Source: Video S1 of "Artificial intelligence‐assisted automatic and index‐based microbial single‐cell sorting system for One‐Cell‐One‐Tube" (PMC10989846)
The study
The authors built a sorter on an upright microscope. It combines image-based object detection (YOLOv5), a 1064 nm optical tweezer and a microfluidic chip, so that single microbial cells can be moved out of a chamber and deposited one per tube.

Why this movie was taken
It demonstrates steps of the automated workflow. The sample is described as yeast cells mixed with microspheres (strain not given for this step), loaded in a chip microchamber about 800 µm across, joined to a main channel by a side channel. It is a recording of the control software: bright-field camera view at left, control panel at right (50x lens selected). There is no fluorescent marker; green graphics are software overlays. Red captions name the step: detection first, tweezer capture and movement later. No scale bar or elapsed-time clock is seen in the supplied frames; frame interval is not stated.

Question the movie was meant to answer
How does the software handle the objects in a mixed sample, and what happens to a selected object under the tweezer?

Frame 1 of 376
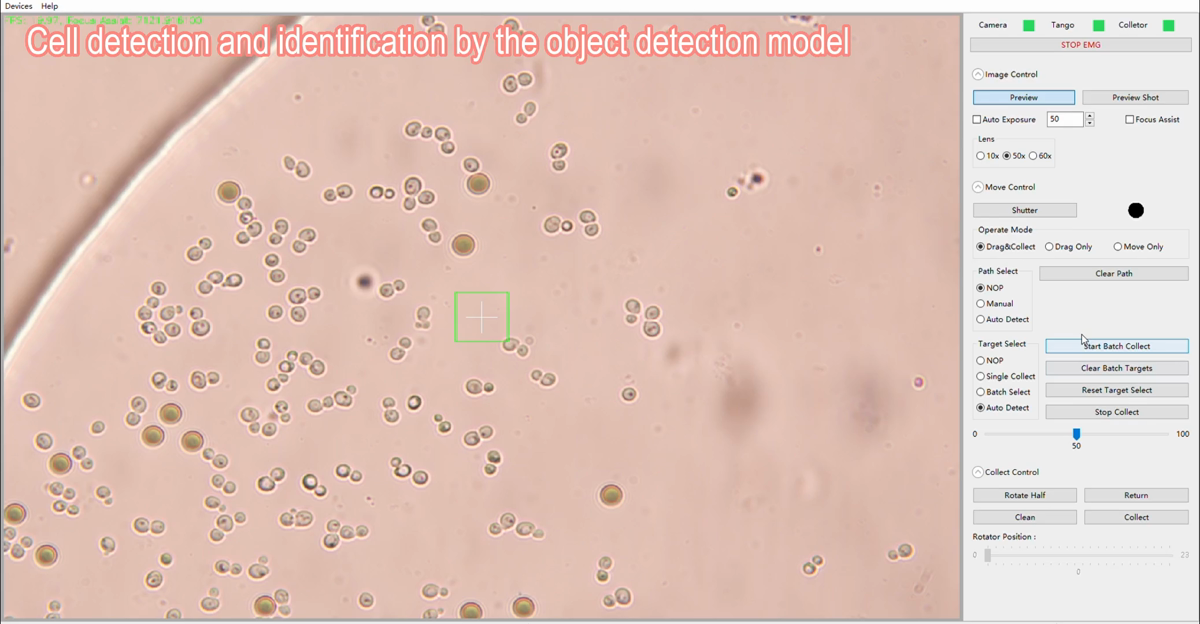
Budding yeast cells and inert microspheres share a fluid-filled microchamber, whose curved wall borders the field. Each yeast normally grows a bud at one site on its surface, fills it with cytoplasm and organelles, and then separates from it by building and digesting a septum between mother and daughter. Many cells here sit as unequal pairs or short clusters, with small buds against larger mothers, which suggests a population that was recently dividing or whose daughters have not fully separated. Bright field cannot tell a joined bud from a cell that merely touches. Many cells have a paler interior zone with a dark spot, probably a vacuole and a granule. The microspheres are larger, evenly round and lack this internal structure.

Most cells are in focus together, so they have probably settled on the chamber floor, more densely toward the wall side.

The test is whether the software can tell yeast from microspheres, and whether a 1064 nm trap can then move a chosen object. Such traps draw in cells because their refractive index exceeds that of the medium, and near-infrared light limits absorption. A mother–bud pair would probably travel as one unit.

For now, no object carries a detection box, and the central target square encloses only medium, so nothing is visibly trapped.

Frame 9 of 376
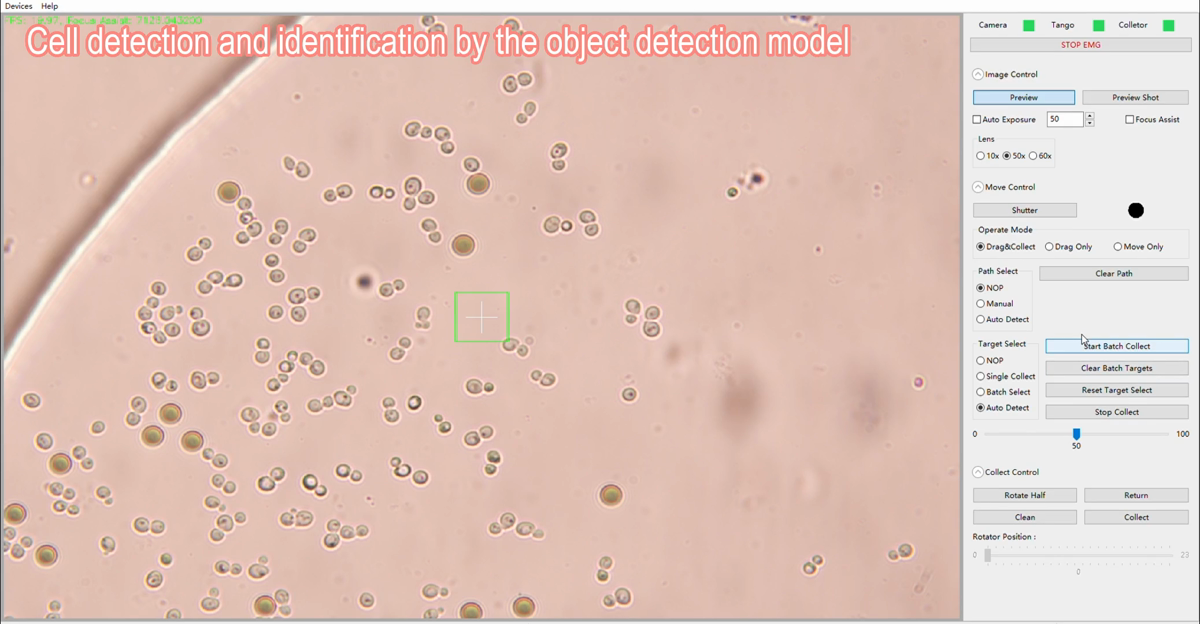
The yeast and microspheres stay at rest over this interval. Single cells, mother–bud-like pairs and clusters all keep their places and their neighbours, and no bud visibly grows or separates. Yeast have no flagella and cannot swim, so only flow, Brownian motion or an outside force could move them. The lack of any shared drift indicates that the fluid around them is nearly still, and it supports the earlier reading that they have settled on the chamber floor, perhaps with weak adhesion. This stillness does not show which pairs are truly joined, because cells merely touching would also stay together without flow. It also says little about growth: in rich medium a budding cycle typically takes about an hour and a half, probably far longer than this stretch.

No object has yet been boxed or drawn toward the central target, so this serves as an undisturbed baseline for judging later tweezer-driven movement.

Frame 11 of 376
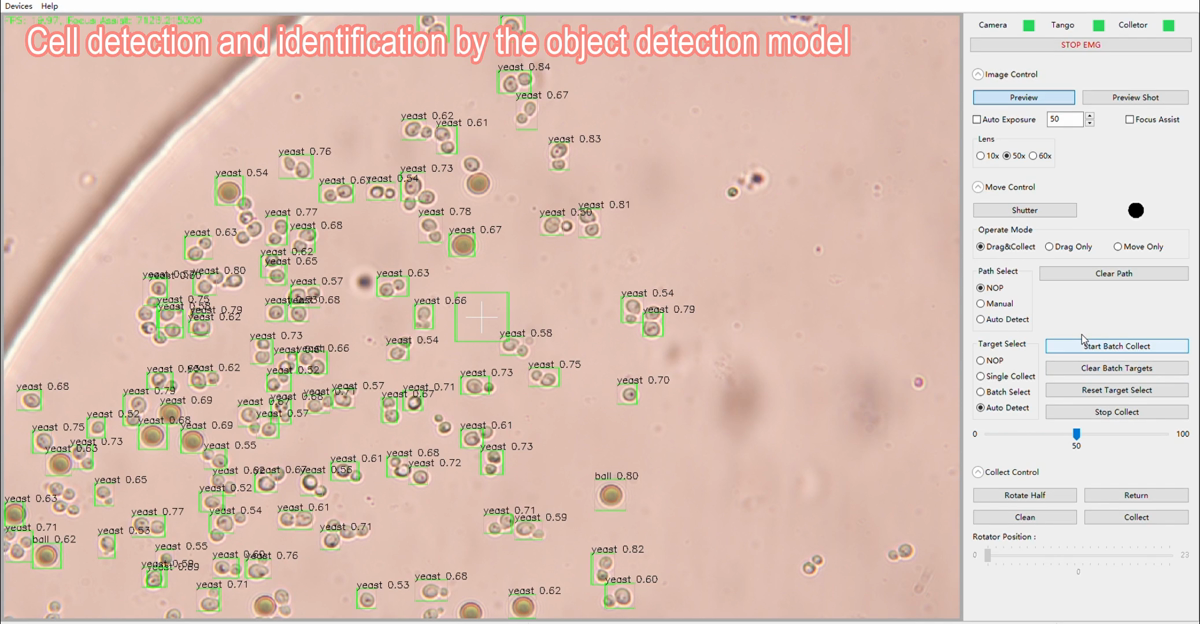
The yeast themselves have not changed: every cell, pair and cluster stays in place while the detection model classifies them from shape and refractive contrast. Many boxes enclose two touching cells as one "yeast". That suits a mother with an attached bud, which share cytoplasm until cytokinesis, but two separated cells in contact would also be collected as one object, with two genomes. Boxing does not settle which pairs are joined.

The model only partly tells the two populations apart. Two microspheres are labelled "ball" (0.80 and 0.62), yet several equally large spheres without vacuole-like detail are called "yeast" at about 0.5–0.7, and some spheres and yeast are unboxed. Probably the shared round, bright-rimmed outline outweighs internal structure and size. The scores give the model's confidence and say nothing about viability or cell-cycle stage.

No object has moved toward the central target, so there is still no sign of trapping.

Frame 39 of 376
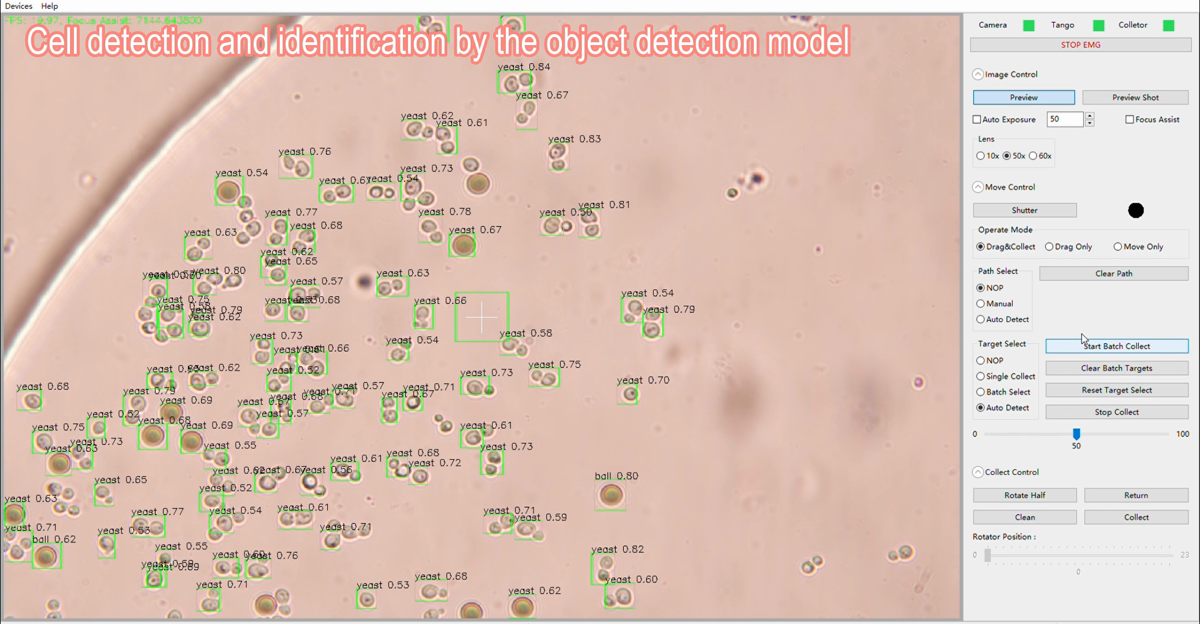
The yeast and microspheres are still at rest, and no bud visibly grows, separates or changes its neighbours. The boxes and scores are also identical to before, so they probably come from one still image that was not re-analysed. The unchanged scores therefore do not confirm the identifications a second time, and the spheres called "yeast" remain misclassified.

The fixed boxes do serve as position markers. The cells and clusters remain inside them, so any displacement is less than about a cell diameter, which strengthens the case for nearly still fluid. It does not prove adhesion: a settled yeast cell about 5 µm across diffuses so slowly that Brownian motion alone would probably keep it in its box for many seconds. This passive stability is what lets a stored position still point to the right cell when collection begins.

The central target still holds only medium, so no trapping is visible yet.

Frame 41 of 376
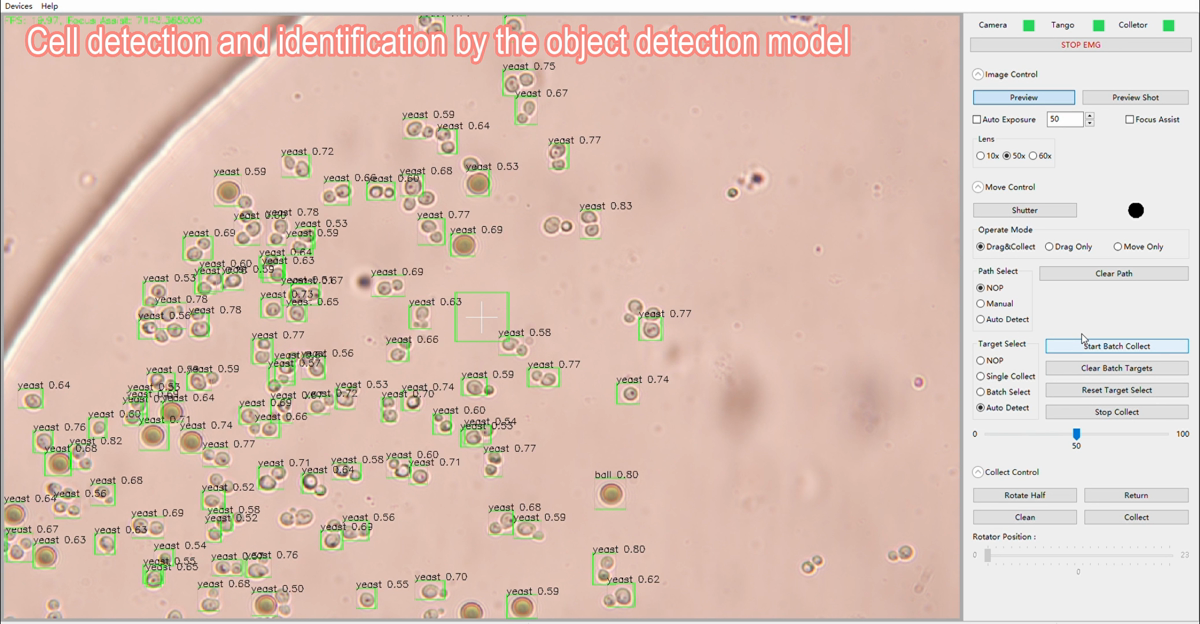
The yeast and microspheres remain in place, with no visible budding, separation or trapping, but the model has now analysed them afresh. Because the cells look the same while their boxes and scores change, the differences are not a physiological response. Slight Brownian wobble, focus shifts or camera noise probably alter the rim contrast enough to move borderline objects across a cutoff, which seems to lie near 0.5, the lowest score displayed.

The new pass separates beads from cells no better. One sphere keeps "ball" at 0.80, but the one called "ball" at 0.62 is now "yeast" at 0.63, and a previously unboxed sphere becomes "yeast" at 0.53. Meanwhile, an intact-looking yeast pair scored 0.61 before has lost its box, and another pair has gained one. A missing box therefore does not mean a cell is dead or abnormal. Most mother–bud-like pairs are again boxed as one object, which fits their shared outline but still cannot show whether they are joined.

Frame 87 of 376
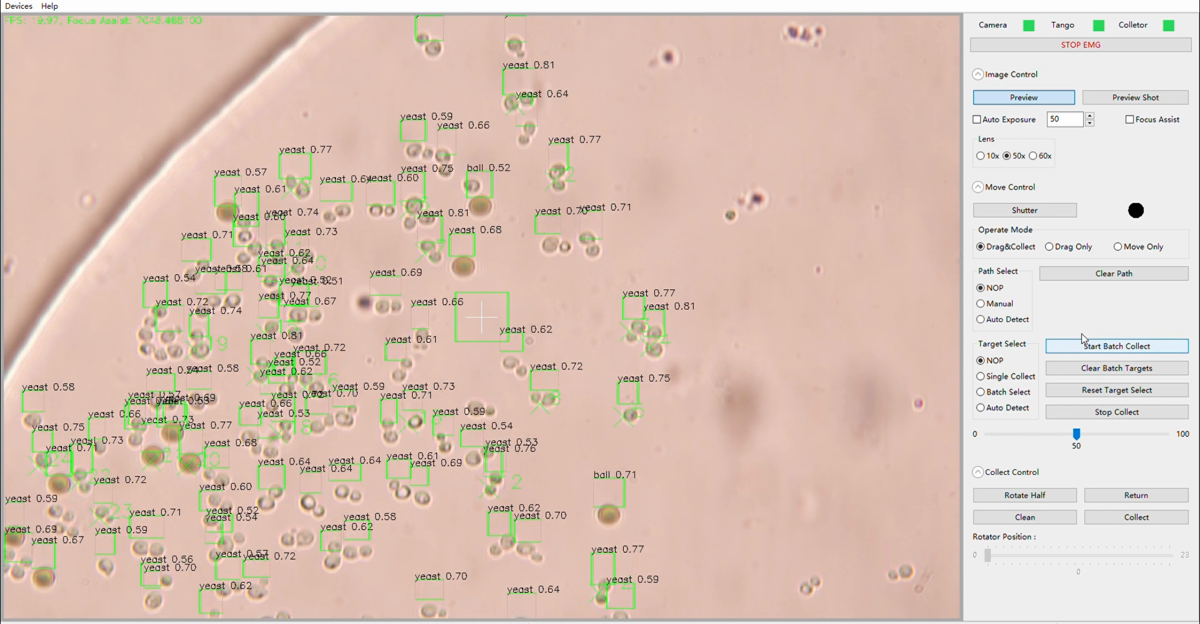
The yeast and microspheres are being carried with their chamber, not dragged by a trap or pushed by flow. Late in the interval, cells, beads and the chamber wall all shift together by about one cell diameter and new objects enter the view, so the stage is moving, probably to bring the first target under a fixed trap. Pairs and clusters keep their neighbours, showing no visible lag, but this says little about adhesion because the fluid moves with the chip.

Before the move, the model made another pass and numbers appeared beside some objects, probably marking a collection queue. One sphere changed from "yeast" at 0.53 to "ball" at 0.52, while most others stay misnamed, so beads could be queued as cells.

The boxes now sit off their cells because they hold the old screen positions. Internal detail also fades through defocus or motion blur, so vacuoles have not necessarily changed. The central target still encloses only medium, with no capture visible.

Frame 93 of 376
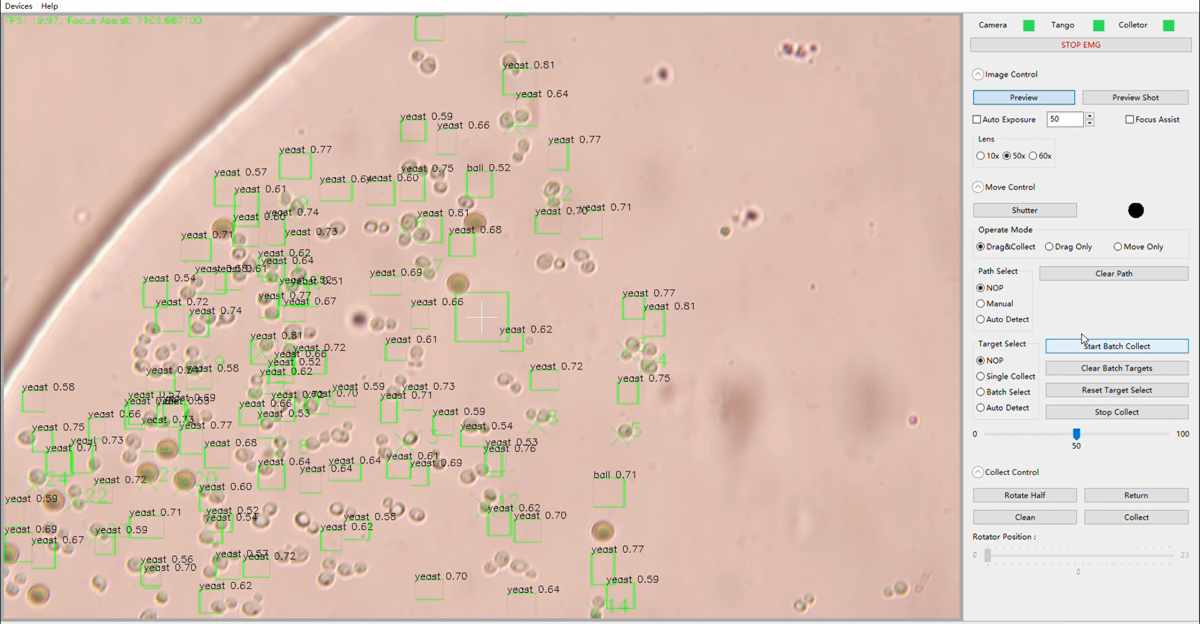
The yeast and microspheres are still riding passively with the chip. Single cells, clusters and the larger beads all travel the same distance in step with the chamber wall, roughly another cell diameter. A trap would pull one object away from its neighbours, and flow would carry objects past the wall; neither happens. Mother–bud-like pairs keep their orientation, with no visible growth or separation, as expected if the confined medium moves with them and shears them little.

The queue numbers travel with their cells while the detection boxes stay behind, so the selected positions are probably tied to stage coordinates. At least two spheres carry such numbers, which strengthens the earlier concern that beads misnamed "yeast" could be collected as cells.

One bead has reached the edge of the central target, but it moved exactly as its neighbours did, so this is a chance passage and not capture.

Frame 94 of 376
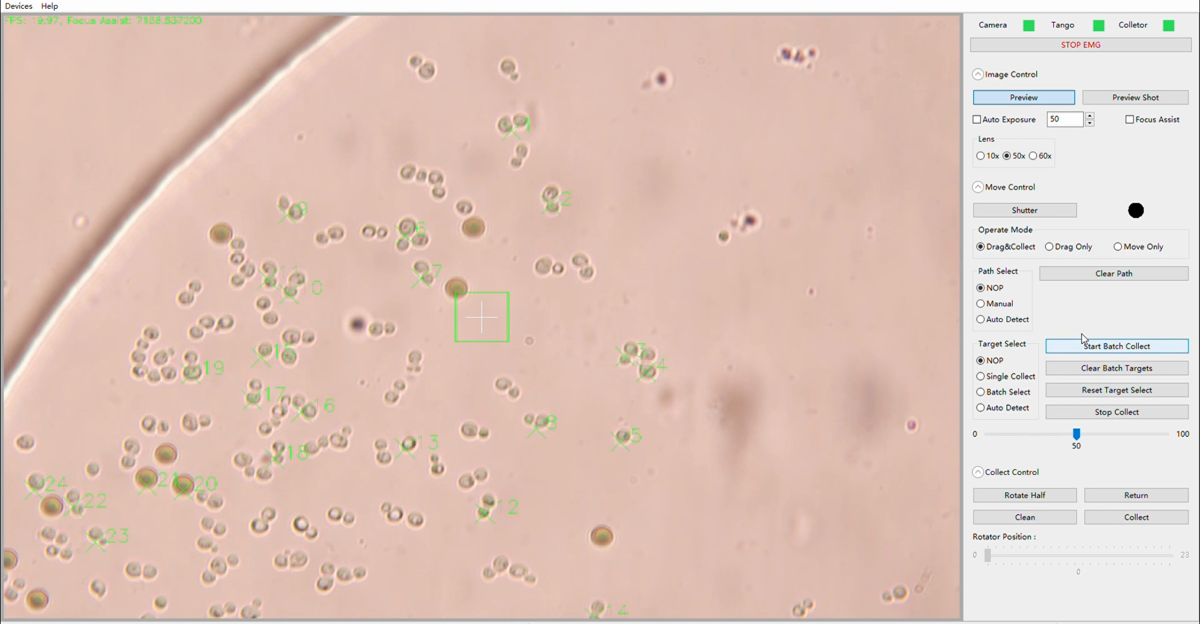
The yeast and microspheres are still carried passively with the chip. Wall, cells and beads shift together by only about a third of a cell diameter, and pairs and clusters keep their arrangement. The bead at the edge of the central target moves with its neighbours, so it is still not captured.

With the stale detection boxes cleared, the queue marks show where a trap would probably aim. Several fall at the contact between two yeast, and one sits amid a cluster of three. In a true mother–bud pair, that point is the neck, where cell wall and, before cytokinesis, shared cytoplasm hold both cells together, so they should travel as a unit. Cells that merely touch could separate or be pulled in together, making "one cell per tube" uncertain. Marks 20 and 21 lie squarely on microspheres, confirming that beads are queued alongside yeast.

No bud visibly grows or detaches.

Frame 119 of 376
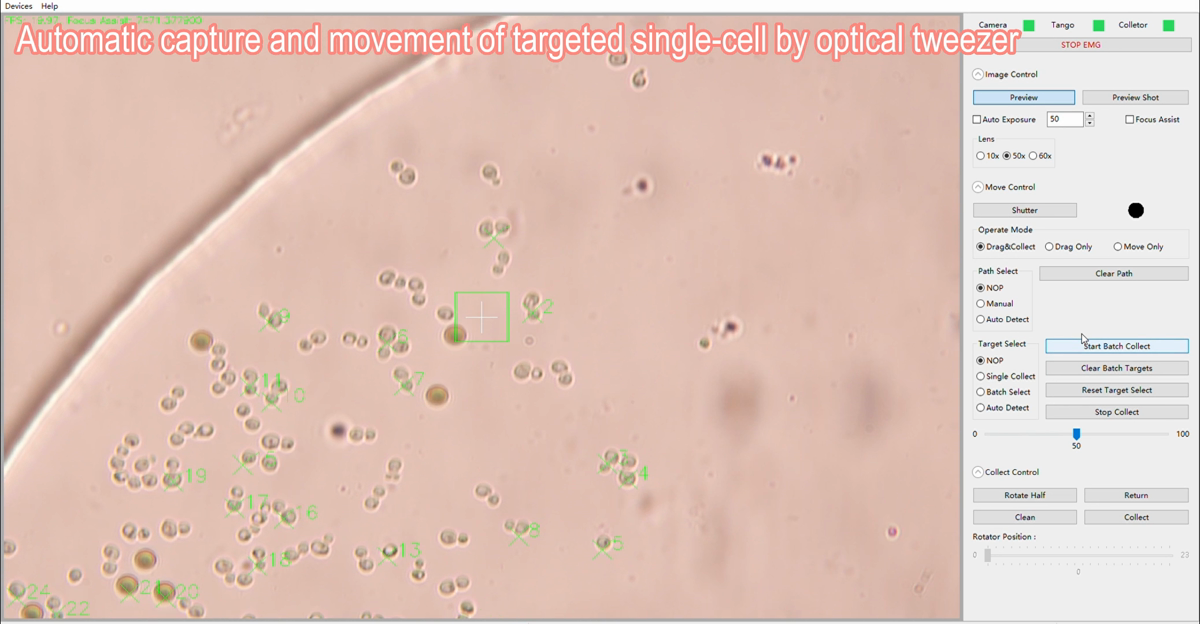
The yeast and microspheres are still carried passively with the chip, but the motion now has a clear destination. The whole population and the chamber wall travel together by about seven cell diameters in even steps, broken only by a few repeated pictures near the start, and the first-queued yeast moves along a straight line aimed at the central crosshair. The stage is therefore probably bringing this target to a fixed trap. It is still several cell diameters short, so despite the caption no cell has been captured.

The earlier bead left the target edge with its neighbours and another took its place, which confirms chance passage.

The first target is a doublet of two similar-sized yeast, marked near their contact. They could be a mother with a large bud or two divided cells touching. They kept their contact during the ride, but this tests their bond little, since gently moved fluid exerts little relative force. Pulling by the trap would test it better.

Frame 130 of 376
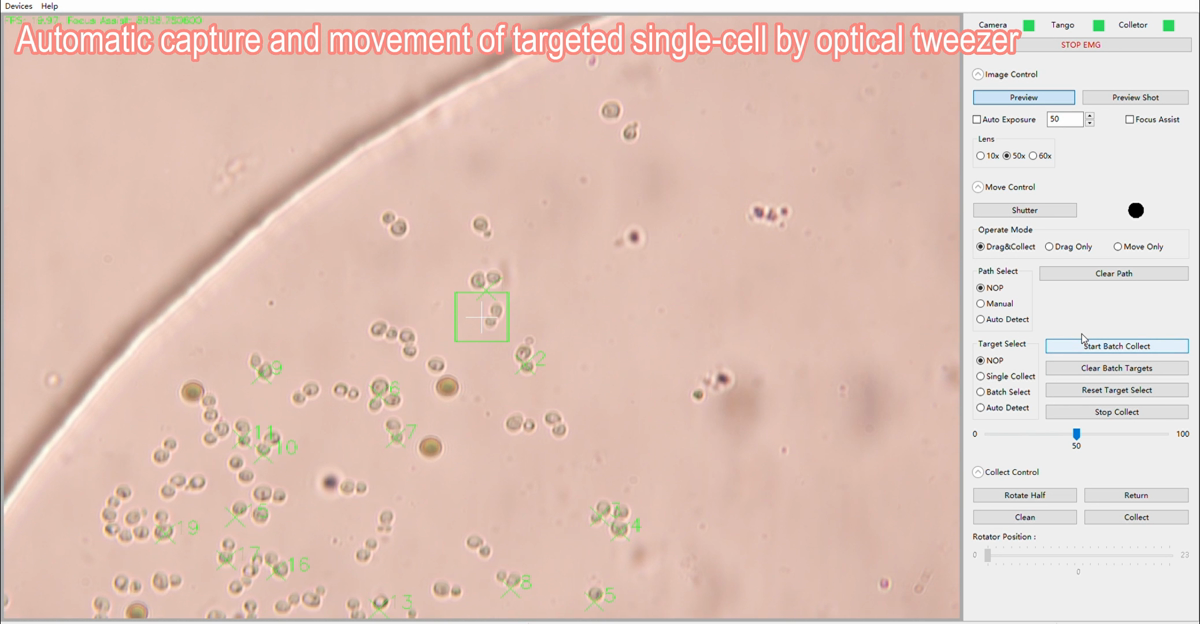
The yeast and microspheres are still being carried with the chip, and the first queued doublet continues its straight approach to the crosshair. Cells, beads and chamber wall move together by about three to four cell diameters at a steady pace, leaving the target about two to three short.

A different, unqueued yeast pair now lies inside the central square, almost on the crosshair. It keeps the same spacing from the target doublet and moves with the rest, so the trap is probably off or too weak here to hold it. With the beam on, this pair could be caught instead, since an optical trap pulls on whatever refractive body lies within about a micrometre of its focus, without recognising the cell chosen.

Both pairs keep their contact and orientation, with no visible budding or separation, but the uniform ride still cannot show which cells are joined. Despite the caption, no capture has occurred.

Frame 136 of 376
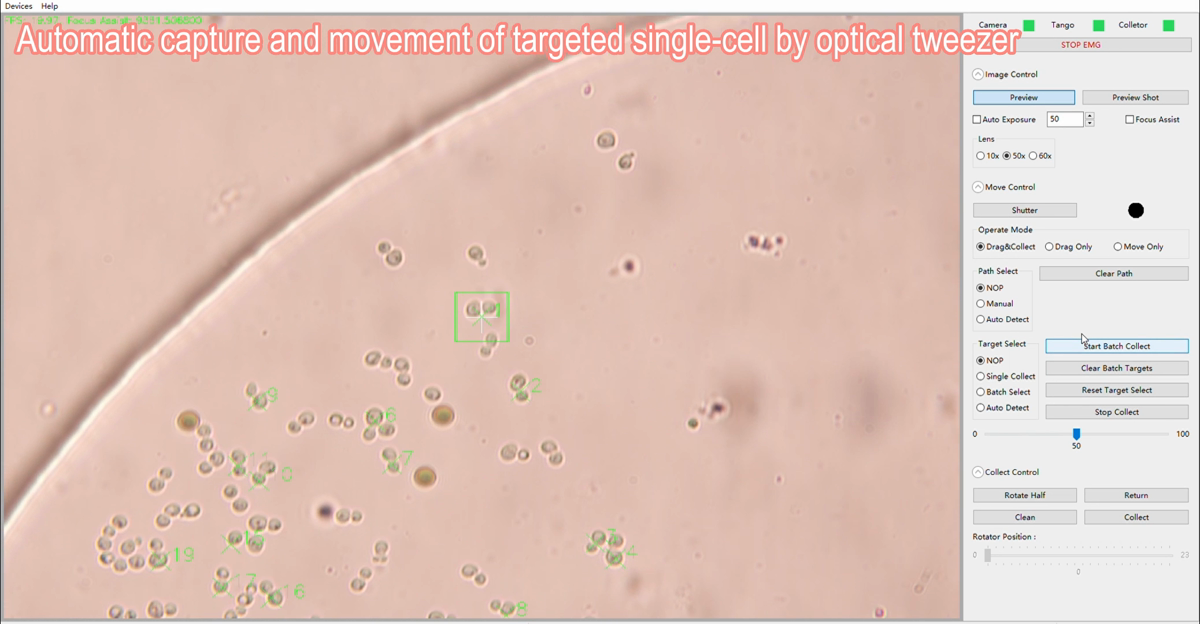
The first queued doublet has now entered the central square, but it arrives as a passenger of the chip and not yet as a trapped object. Cells, beads and chamber wall all shift by about two cell diameters at an even pace, and the doublet neither gains on its neighbours nor lags behind them, ending about half a cell diameter short of the crosshair.

The unqueued pair makes a useful control. It leaves the crosshair region with its orientation and its spacing from the doublet unchanged. An active trap would probably have held, tilted or slowed it, and the shutter indicator is still in its original filled state, so the beam is most likely blocked.

The crosshair now lies near the contact between the doublet's two similar-sized cells. If they share a neck, a trap here should carry both; if they only touch, it could take one or both. Their contact persists, with no visible budding or separation, so capture remains untested.

